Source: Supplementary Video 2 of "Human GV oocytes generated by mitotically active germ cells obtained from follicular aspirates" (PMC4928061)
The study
The authors isolate cells they call female germline stem cells from small pieces of human ovarian tissue found in follicular aspirates (faFGSCs), grow them as lines, and test what they do in different culture conditions, including with retinoic acid or ovarian granulosa cells.

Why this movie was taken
It belongs to the part on how granulosa cells affect the faFGSCs. Human faFGSCs were seeded on a monolayer of granulosa cells isolated from 3-week-old mice. Whether retinoic acid was in the medium is not stated for this movie. It is a single grey panel, phase contrast with a 4x objective, with no fluorescent marker. Black arrows mark the female germ cells from faFGSCs; the other cells are not labelled individually. It covers 19 h to 37 h of co-culture. The methods give one frame every 10 or 15 min; the number of distinct frames fits 10 min. No clock is printed. Scale bar 100 µm.

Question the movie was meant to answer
How do the arrowed germ cells behave over time in co-culture with granulosa cells, and how do they relate to the cells around them?

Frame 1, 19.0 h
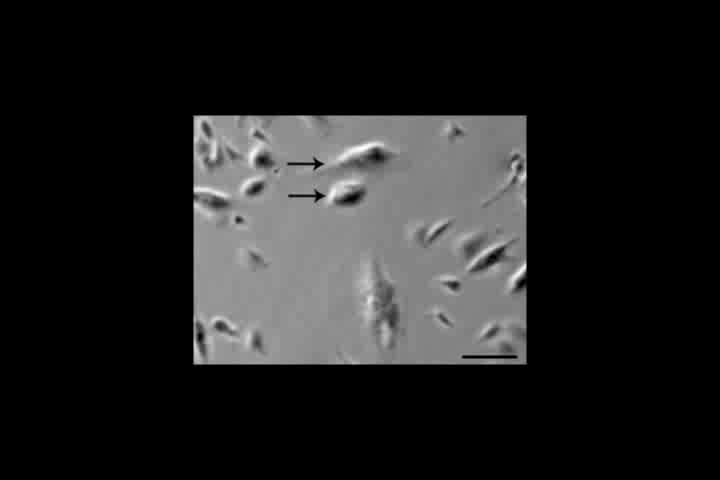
This is a two-species co-culture that partly rebuilds the partnership of the ovarian follicle: human germ-line cells (faFGSCs) seeded among granulosa cells from juvenile mice. In the follicle, granulosa cells surround the oocyte, feed it through gap junctions on fine cell projections, and supply signals such as KIT ligand, while the oocyte returns factors such as GDF9. Whether adult human ovaries contain true germline stem cells is still debated, so the movie tests behaviour: do the arrowed cells stay apart, migrate, change shape, or associate with their neighbours?

At 19 h the two arrowed germ cells lie close together but look separate. The upper one is stretched to roughly 130 µm with a tapered tail, which suggests an attached, polarised and possibly migrating cell. The lower one is a compact oval about 65–70 µm long, and its strong relief suggests a thick body that is less spread. Most surrounding cells are smaller and spindle-shaped or oval; they are probably mainly granulosa cells, though none is labelled. They sit scattered with open substrate between them, so the "monolayer" is sparse here, and no neighbour clearly touches the arrowed pair. A large, granular, spread cell below them is of unknown identity. One frame cannot show movement or signalling.

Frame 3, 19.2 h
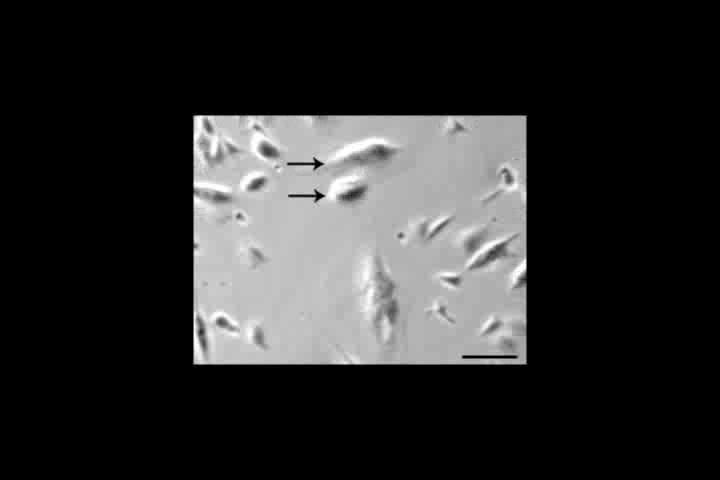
The two arrowed germ cells hold their shapes and their spacing over this short step: the upper stays stretched and tapered, the lower stays a thick oval, and a gap remains between them. Their small displacement matches a shift of the whole field, so it is not evidence of migration, and the polarised shape of the upper cell has not yet been shown to mean movement.

The unlabelled neighbours are more active. The cell with the long thin process, far from the pair, now has a rounder body nearer that process, whose visible length has shortened; this probably reflects actomyosin contraction pulling the body forward along an attached protrusion, though partial detachment and rounding could look similar. A small spindle cell has become more branched, probably by actin-driven protrusion, and the rounded cell to the germ cells' left has become more oval and moved by roughly 10 µm. None visibly contacts the pair, so these changes give no sign of a response to the germ cells.

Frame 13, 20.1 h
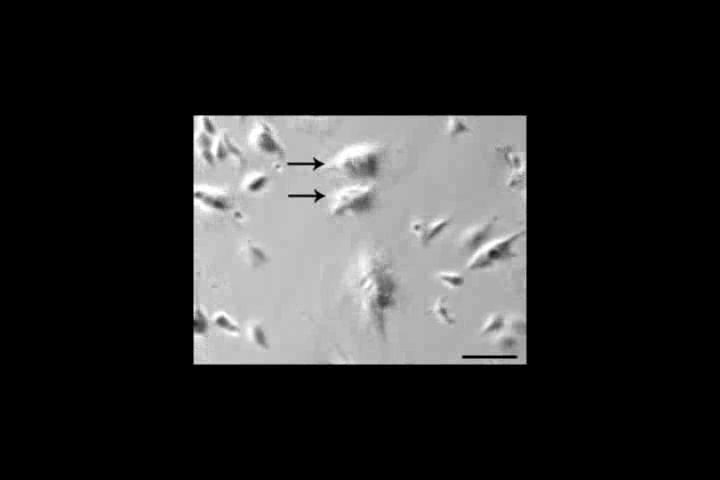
Both germ cells are reshaping where they sit, which shows active cytoskeletal remodelling but not yet net migration. The upper cell shortens from about 130 to 100 µm: its far, tapered end draws in while the end beside the arrow stays put, and its body broadens toward its partner, mostly after 19.6 h. This probably reflects adhesion release and actomyosin contraction at one end, with spreading along the side. The lower cell changes from a thick oval to a flatter, angular form with a short pointed extension and weaker relief, as expected if it is spreading on the substrate. The gap between them narrows, but contact is not resolved, and no small neighbour has joined them.

The large granular cell also remodels, leaving a thin tail. The distant cell lost its process by about 19.4 h, stayed rounded, then became two irregular clumps; this weakens my earlier forward-pulling explanation. Blebbing death is likely, though division followed by respreading remains possible.

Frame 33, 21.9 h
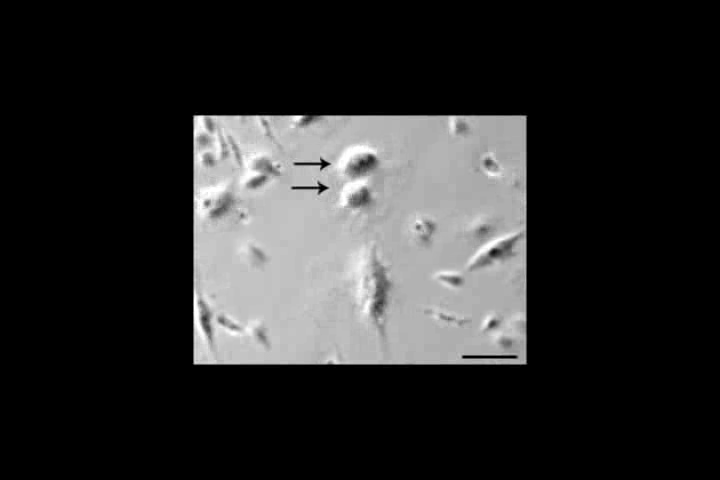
The two germ cells alternately stretch and contract, ending up compact and closely paired, so the earlier flattening of the lower cell was not the start of lasting spreading. The upper cell loses its taper by 20.3 h, lengthens obliquely until about 20.9 h, then shortens over the next half hour to a thick body, roughly 70 µm long at 21.9 h. The lower cell extends and withdraws short points before shrinking to about 55 µm. Cortical actomyosin contraction with adhesion turnover probably drives this; pre-mitotic rounding is possible, but neither cell divides. The gap between them widens at 20.7–21.0 h, then closes until their edges appear to meet, though the bright phase halo hides whether the membranes touch.

Faint wisps now lie between the lower cell and the narrowing granular cell, perhaps a thin lamella or retraction fibres. An unlabelled cell crawls about 40 µm to abut its oval neighbour, but none joins the pair. One distant clump has become a compact, mobile body, so my suggestion that the whole cell had died now looks doubtful.

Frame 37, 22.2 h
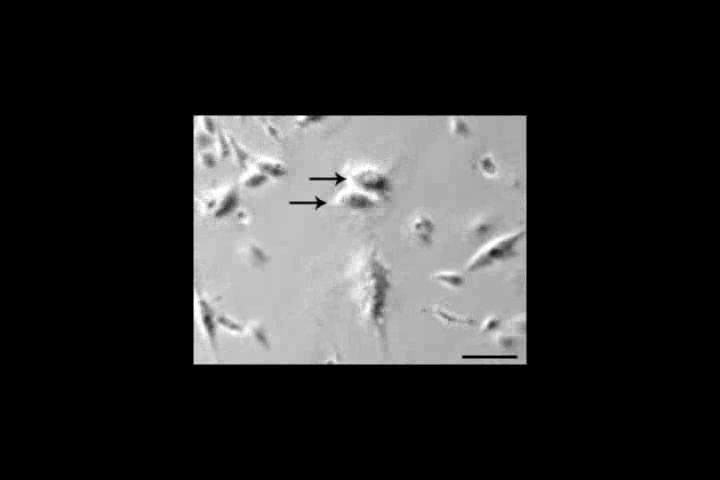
The upper germ cell now moves as a whole body toward its partner, the clearest net displacement of an arrowed cell so far. Its centre shifts about 40 µm in roughly 20 minutes while most distant cells barely move. It swings down and along the lower cell's far side, first tilting and extending that way, then bringing the rest of its body along. This fits rapid amoeboid-like crawling, with protrusion followed by actomyosin contraction, though recoil or pulling through a shared adhesion could do the same.

The lower cell stays nearly in place but changes from a compact body into a low spindle with a pointed end, so it is probably re-adhering and spreading. The upper cell's weaker relief also suggests flattening, and since neither has divided, pre-mitotic rounding is now less likely. The two now lie flank to flank, but overlapping halos hide any junction, and attraction cannot be told from chance contact. To their left, one of the abutting unlabelled cells stretches slightly toward the pair without reaching it.

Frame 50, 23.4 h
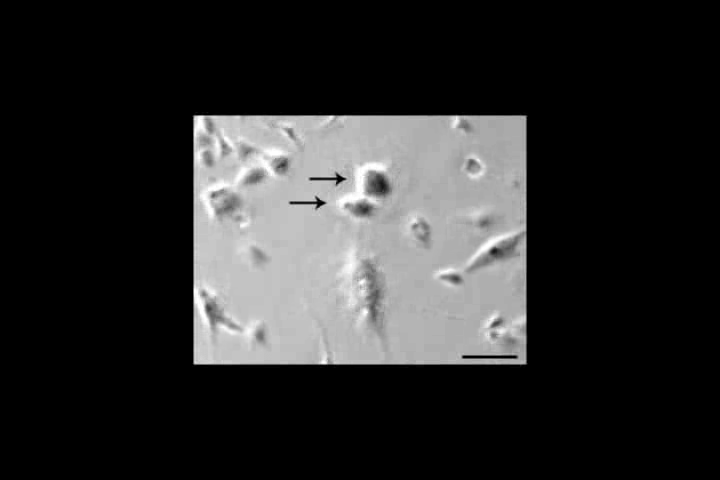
The upper germ cell stops travelling and rounds up beside its partner. It shortens first, becoming thick and compact by 22.8 h, then swells into a nearly circular outline at 23.0–23.2 h, about 45–50 µm across with a strong halo. Loss of adhesion plus rising cortical tension probably drives this. I was too quick to read its weaker relief as lasting flattening and to downgrade pre-mitotic rounding; both readings are open again. No cleavage follows, and its squarer outline at 23.4 h may mean renewed adhesion.

The lower cell stays a low spindle with a small knob at one end, perhaps a bleb or short protrusion. The pair remain closely apposed through all this, consistent with some adhesion, though no junction is resolved.

Unlabelled cells remodel independently: the left neighbour spreads broad and flat, and a distant thin process retracts toward a cell body by 23.0 h, leaving a faint trace, probably retraction fibres. No granulosa-like cell joins the pair.

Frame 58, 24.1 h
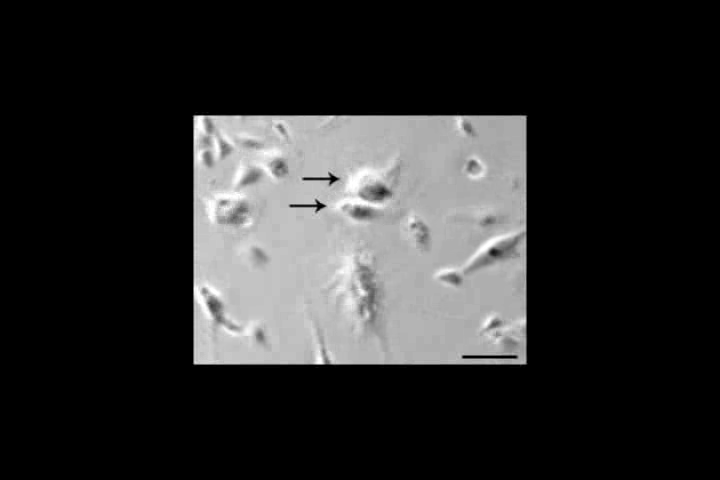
The upper germ cell leaves its rounded state and respreads beside its partner without dividing, which supports renewed adhesion at 23.4 h and again weakens the pre-mitotic reading. By about 23.7 h its thick body draws to a point at the end away from the arrows and settles against the lower cell. A thin process on its far side then becomes clear by 24.1 h, reaching roughly 50 µm away from the partner. Actin-driven protrusion with new adhesions probably drives this, though a retraction fibre left as the body shifts could look similar.

The lower cell elongates modestly into a low spindle aligned with its partner. The two now share a long, curved flank, consistent with adhesion or simple crowding; the halo between them still hides any junction.

The large granular cell develops a frayed margin of fine projections, either active protrusions or retraction fibres. The broad left neighbour contracts into a more compact shape, so its spreading was temporary. Neither visibly joins the pair.

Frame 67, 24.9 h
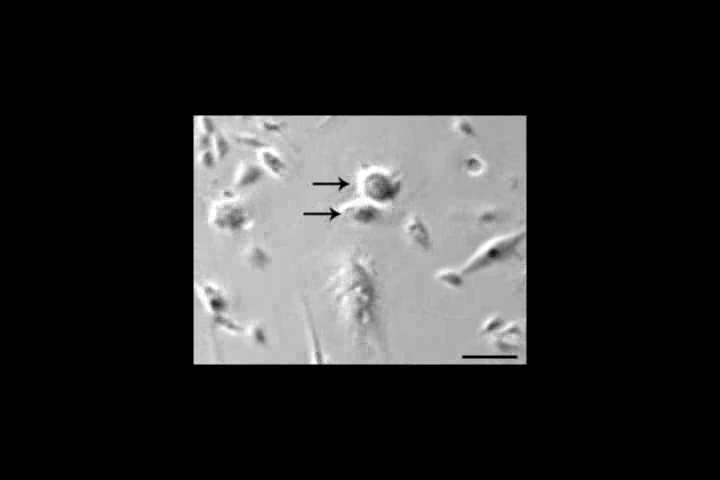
The upper germ cell rounds up for a second time, about an hour and a half after its first rounding and again without dividing. Its far-side process shortens by 24.4 h and is lost by 24.6 h, while the tapered body draws into a thick, nearly circular form about 50–55 µm across with a strong halo. The process was therefore not a lasting anchor. Weakened adhesion plus rising cortical actomyosin tension probably drives this; the repetition favours a spread-and-contract cycle, though mitotic entry remains possible. By 24.9 h a small projection reappears on the far side, perhaps a bleb or renewed protrusion.

The lower cell stays low and attached, its central body shortening while a faint, thin edge still extends toward its arrow. The pair remain apposed, so their association outlasts another shape change, but the halo still hides any junction.

Unlabelled cells remodel too: the round neighbour left of the pair becomes a spindle, and a distant elongated cell contracts away from its tail. None joins the pair.

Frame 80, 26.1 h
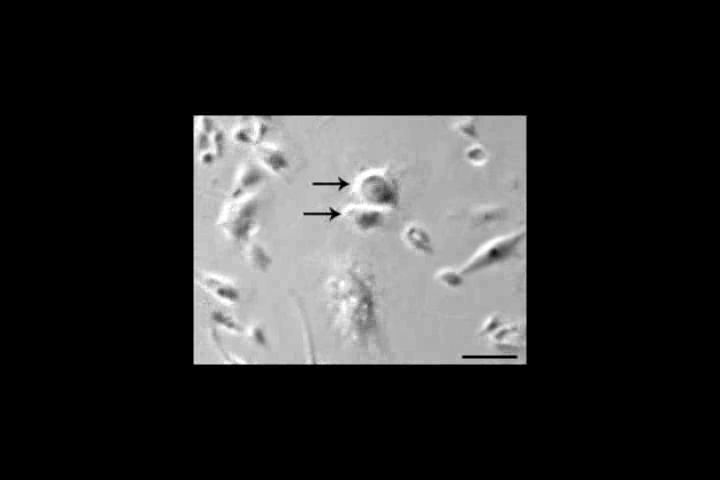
The upper germ cell now holds its rounded form instead of quickly respreading. It stays about 50–55 µm across for over an hour, much longer than its first rounding, which weakens my picture of a quick spread-and-contract cycle. Sustained cortical tension with limited adhesion probably maintains it. Mitotic arrest or early damage could look similar, but neither cleavage nor obvious blebbing appears. Fine points come and go on its far side, so it probably keeps probing or holding the substrate, and by 26.1 h a darker rim beside the round body may be a partly spread margin.

The lower cell gathers into a compact body while its thin edge persists. The curved border between the two straightens by about 25.4 h, as expected if they press or adhere together, although the halo still hides any junction.

The broad left neighbour elongates mainly between 25.4 and 25.7 h, drawing close to the cell above it. Such unlabelled cells associate among themselves, while none joins the germ-cell pair.

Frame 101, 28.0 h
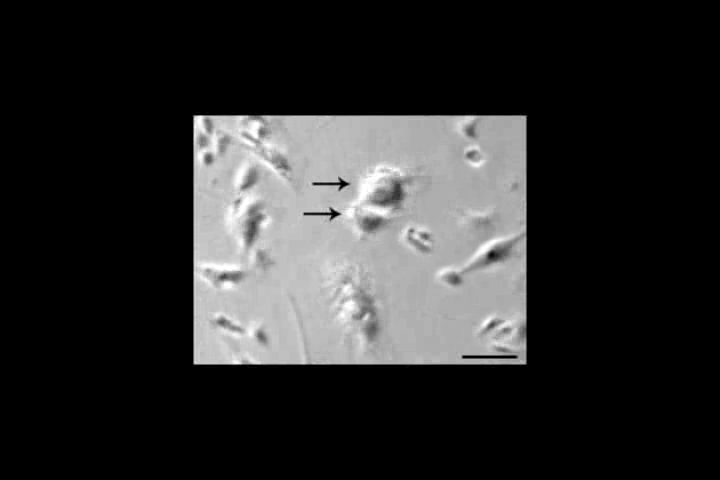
The upper germ cell ends its long rounded phase by respreading rather than dividing, so mitotic arrest now looks less likely. The order is informative: a long thin process extends from its far side by 26.4 h and broadens into a faint fan by about 27.4 h while the body is still round. Only from 27.6 h does the body widen, its halo weaken and its margin fray. This fits actin-driven protrusion making new adhesions first, then relaxed cortical tension letting the body spread. A process forms away from the partner as at 24.1 h, hinting at persistent polarity. The body shifts only slightly that way.

The lower cell becomes more angular and puts out a faint tapered point on the same side, about 40 µm long by 28.0 h; it passes close beside the small right-hand neighbour without clearly touching it. The germ cells' shared border tilts, but they stay apposed; a junction remains unresolved.

The left neighbour narrows into a spindle whose tip reaches or nearly reaches the small flat cell below. Another unlabelled cell stretches out above, and the granular cell condenses toward its lower end. None joins the pair.

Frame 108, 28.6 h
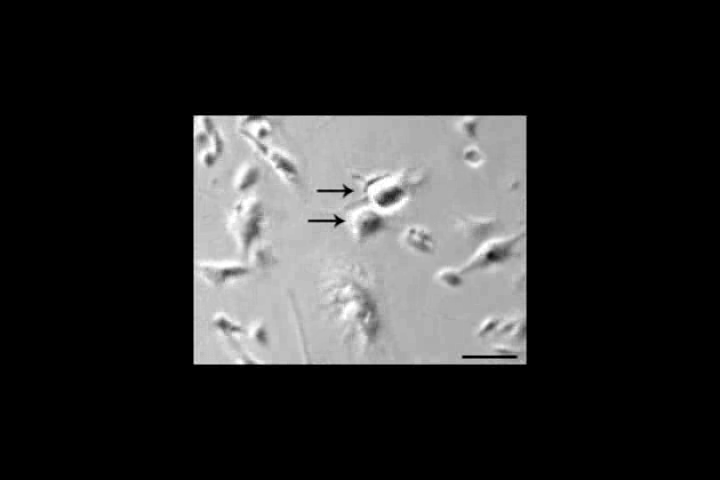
The upper germ cell abruptly reverses its respreading, so its newly spread margin was only a temporary foothold. From 28.1 h its body draws toward the far side. By 28.4 h it is a thick, strongly haloed oblong, having pulled away from the margin facing its arrow. Fine strands and a small dark knot stay behind there, with several strands distinct by 28.6 h, and a thin process persists on the far side. These are probably retraction fibres still anchored to the substrate while cortical actomyosin contracts the body. Cells rounding for mitosis can leave similar fibres, but no cleavage is seen, and this third contraction favours repeated spreading and retraction.

The lower cell stays put as a compact, angular body, thicker on its arrow side, and remains closely apposed, although the halo still hides any junction.

The stretched unlabelled cell above the left neighbours contracts into an oval. The granular cell keeps its frayed fan, and no unlabelled cell joins the pair.

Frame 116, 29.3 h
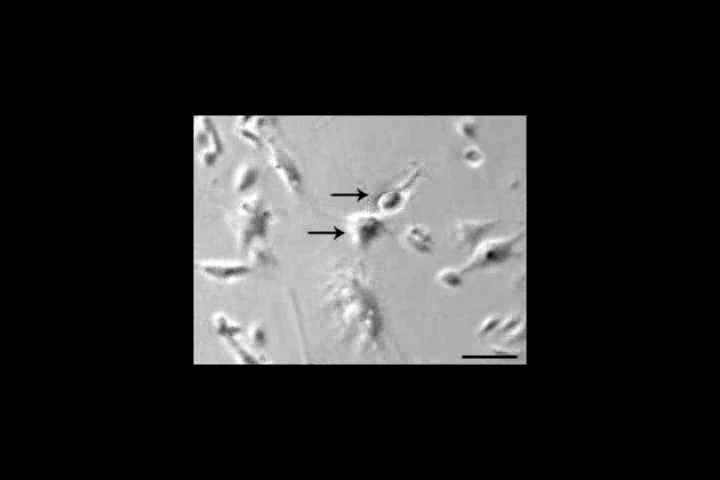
The upper germ cell turns its third contraction into a polarised shape, sending out one long process away from its partner. The strands it left toward its arrow gather into a short dark strip beside the body by 28.9 h, and the strip is no longer distinct by 29.2 h. This fits retraction fibres releasing, though some material may have been shed.

On the far side the process thickens, then lengthens to roughly 50 µm, most quickly after 29.0 h, as the thick body shrinks to an oval about 40 µm long with a weaker halo. Cytoplasm probably flows into the process and into a faint thin margin near the arrow, leaving the nuclear region as the bulge. Asymmetric division or fragmentation could also shrink the body, but no clear daughter cell appears.

The lower cell stays angular and shifts about 10 µm away. A small dark speck appears between the two at 29.2 h, perhaps a remnant or tether; their halos still meet, so separation is unproven.

Among unlabelled cells, one on the left narrows into a spindle and another above it elongates. None joins the pair.

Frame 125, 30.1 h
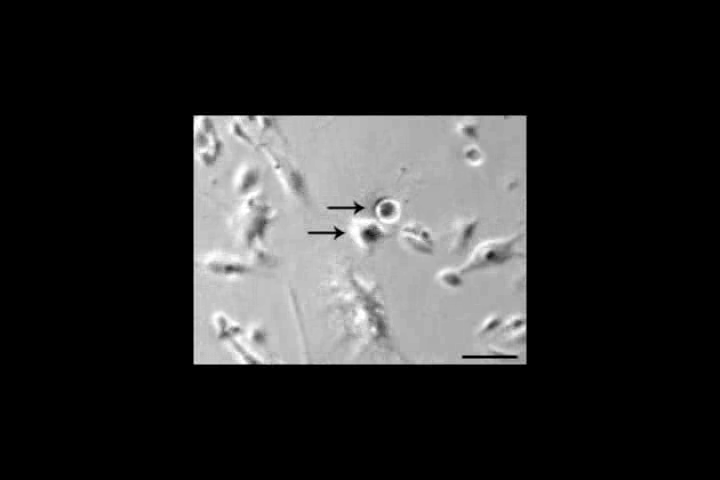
The lower germ cell now makes the first visible bridge to an unlabelled neighbour, and it is brief. A tapered spike grows out of the germ cell's own body toward the small right-hand cell at 29.4 h, while the neighbour shows no matching process; by 29.6 h the spike spans the gap, and at 29.7–29.9 h it is a distinct, straight strand. By 30.1 h the strand has broken, leaving material on the neighbour's side and a short point on the germ cell. The germ cell therefore probably began the link, with the neighbour perhaps adding to it. In the follicle the polarity is the reverse, because granulosa cells send their projections to the oocyte (PMC8202234). Here it could be contact sampling or a transient adhesion; nothing shows gap-junction coupling.

The upper germ cell loses its long process by 29.6 h and rounds up by 29.7 h, leaving specks along the old track, probably retraction remnants. Its polarised shape was thus temporary. The body settles about 15–20 µm closer to its partner, and at roughly 40 µm across it is smaller than in its earlier rounding, so lost material or shrinkage is possible, but neither division nor blebbing is visible.

The lower germ cell becomes more compact, and a flat unlabelled cell farther right narrows into a spindle.

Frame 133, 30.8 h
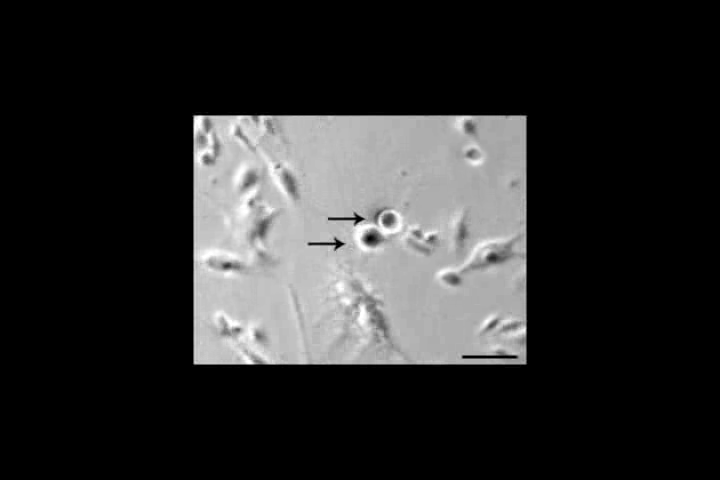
The lower germ cell now gives up most of its spreading and rounds for the first time, so it is no longer the attached partner beside a cycling neighbour. Its angular arrow-side margin and lower point draw in mainly between 30.2 and 30.6 h, and by 30.8 h it is nearly circular with a strong halo. Adhesion loss with rising cortical tension probably drives this; mitotic rounding is possible, but no cleavage follows. Most other cells stay spread, which argues against a culture-wide detachment.

The cell does not round completely: a short tapered process still points at the right-hand neighbour, comes close to the neighbour's edge near 30.4 h, then shortens to a nub without a distinct bridge re-forming. The germ cell therefore probably keeps probing in that direction while it lets go elsewhere, although a remnant of the broken strand could look similar. The neighbour becomes more knobbed and shifts slightly away.

The upper cell stays round while its body shifts about 20 µm toward its partner. With no visible leading process, it may be pulled through a shared adhesion as the lower cell contracts, although hidden crawling or passive drift could also explain this. Their halos now merge, but a junction is still unresolved. The granular cell's upper end draws back from the pair.

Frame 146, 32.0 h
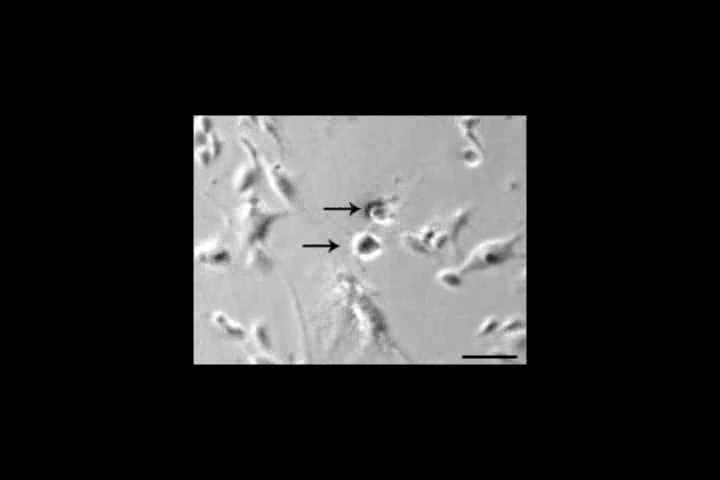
The upper germ cell abruptly loses its smooth, round form and separates from its partner, so their long apposition was not a permanent attachment. It stays round until about 31.2 h, narrows to an oval by 31.4 h, then by 31.6 h becomes a lobed, ragged mass, and by 32.0 h a small ring-like body with dark material beside it and fine extensions on its far side. Vigorous blebbing from a contractile cortex, possibly the start of cell death, would explain the speed and irregular lobes; sudden respreading with ruffles remains possible. Two dark parts at 31.8 h do not persist as clear daughters, so division is unsupported.

The bodies move apart by roughly 15–20 µm, opening a gap between their halos. The lower cell's nub toward its right-hand neighbour is withdrawn by about 31.6 h, so no link to an unlabelled cell remains visible. The cell shifts away from its partner and turns from round to angular while keeping a strong halo, which suggests slight re-adhesion rather than full spreading.

The right-hand neighbour stretches toward the spindle cell beyond it, reaching or nearly reaching it by 31.4 h, then becomes knobbed again.

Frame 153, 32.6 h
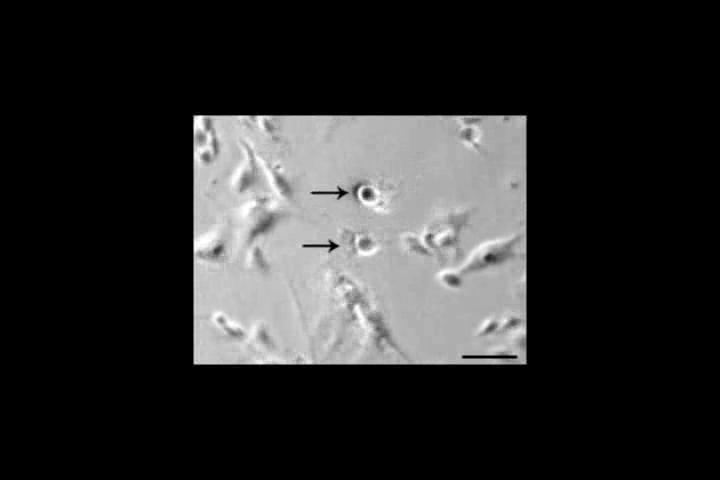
The upper germ cell now crawls away from its partner, so the breakup of the pair becomes real migration. Its body moves about 40 µm in roughly half an hour while most other cells barely shift, and by 32.4 h it is again a smooth, round body. It travels toward a dark, crescent-shaped margin on its arrow side and trails frayed strands behind. This fits an actin-rich lamella leading and retraction fibres peeling off the rear. The recovery and directed movement make the death I suggested at 32.0 h less likely, though the ragged trail may include shed material.

The lower cell is re-adhering without travelling: a thin, ragged fan appears on its arrow side by 32.2 h and broadens by 32.4 h, while the body shrinks and its halo weakens, probably as cytoplasm spreads into the fan. The fan does not follow the partner, so neither cell visibly seeks to restore contact. On the opposite side a barely visible line runs from the lower cell toward the right-hand neighbour by about 32.5 h, probably a new thin strand, though it is too faint to say which cell made it.

To the right, the unlabelled spindle cell flattens beside its knobbed neighbour.

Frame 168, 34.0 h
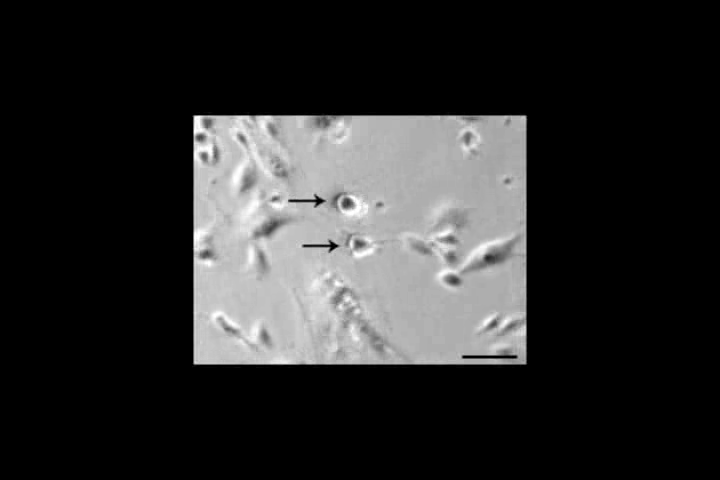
The lower germ cell regains a bridge to its right-hand neighbour, and this one holds for over an hour. The strand is faintly continuous by 32.7–32.9 h, distinct by 33.1 h, spans a gap of roughly 50 µm, and is still there, thinner, at 34.0 h, so the contact outlives the brief one near 30 h. Meanwhile the cell's arrow-side fan narrows and its body becomes triangular, pointing along the strand, which suggests an adhesive, tension-bearing link. Either cell could have made it, and signalling or gap-junction coupling remains unproven.

The upper germ cell keeps crawling, about 40 µm, in a stop-and-go pattern: it advances early, nearly pauses from 33.1 to 33.7 h, then jumps as its frayed rear collapses, leaving a dark speck behind. This fits rear adhesions resisting, then releasing, with a little material shed. It ends slightly nearer its partner, so "away" no longer describes its course.

Beyond the bridged neighbour, an unlabelled cell rounds up until 33.6 h, and at 33.7 h two bodies of similar size lie there. Division is possible, but a low dark body already lay beside the round one at 33.3–33.6 h, so reshaping of two cells is at least as likely.

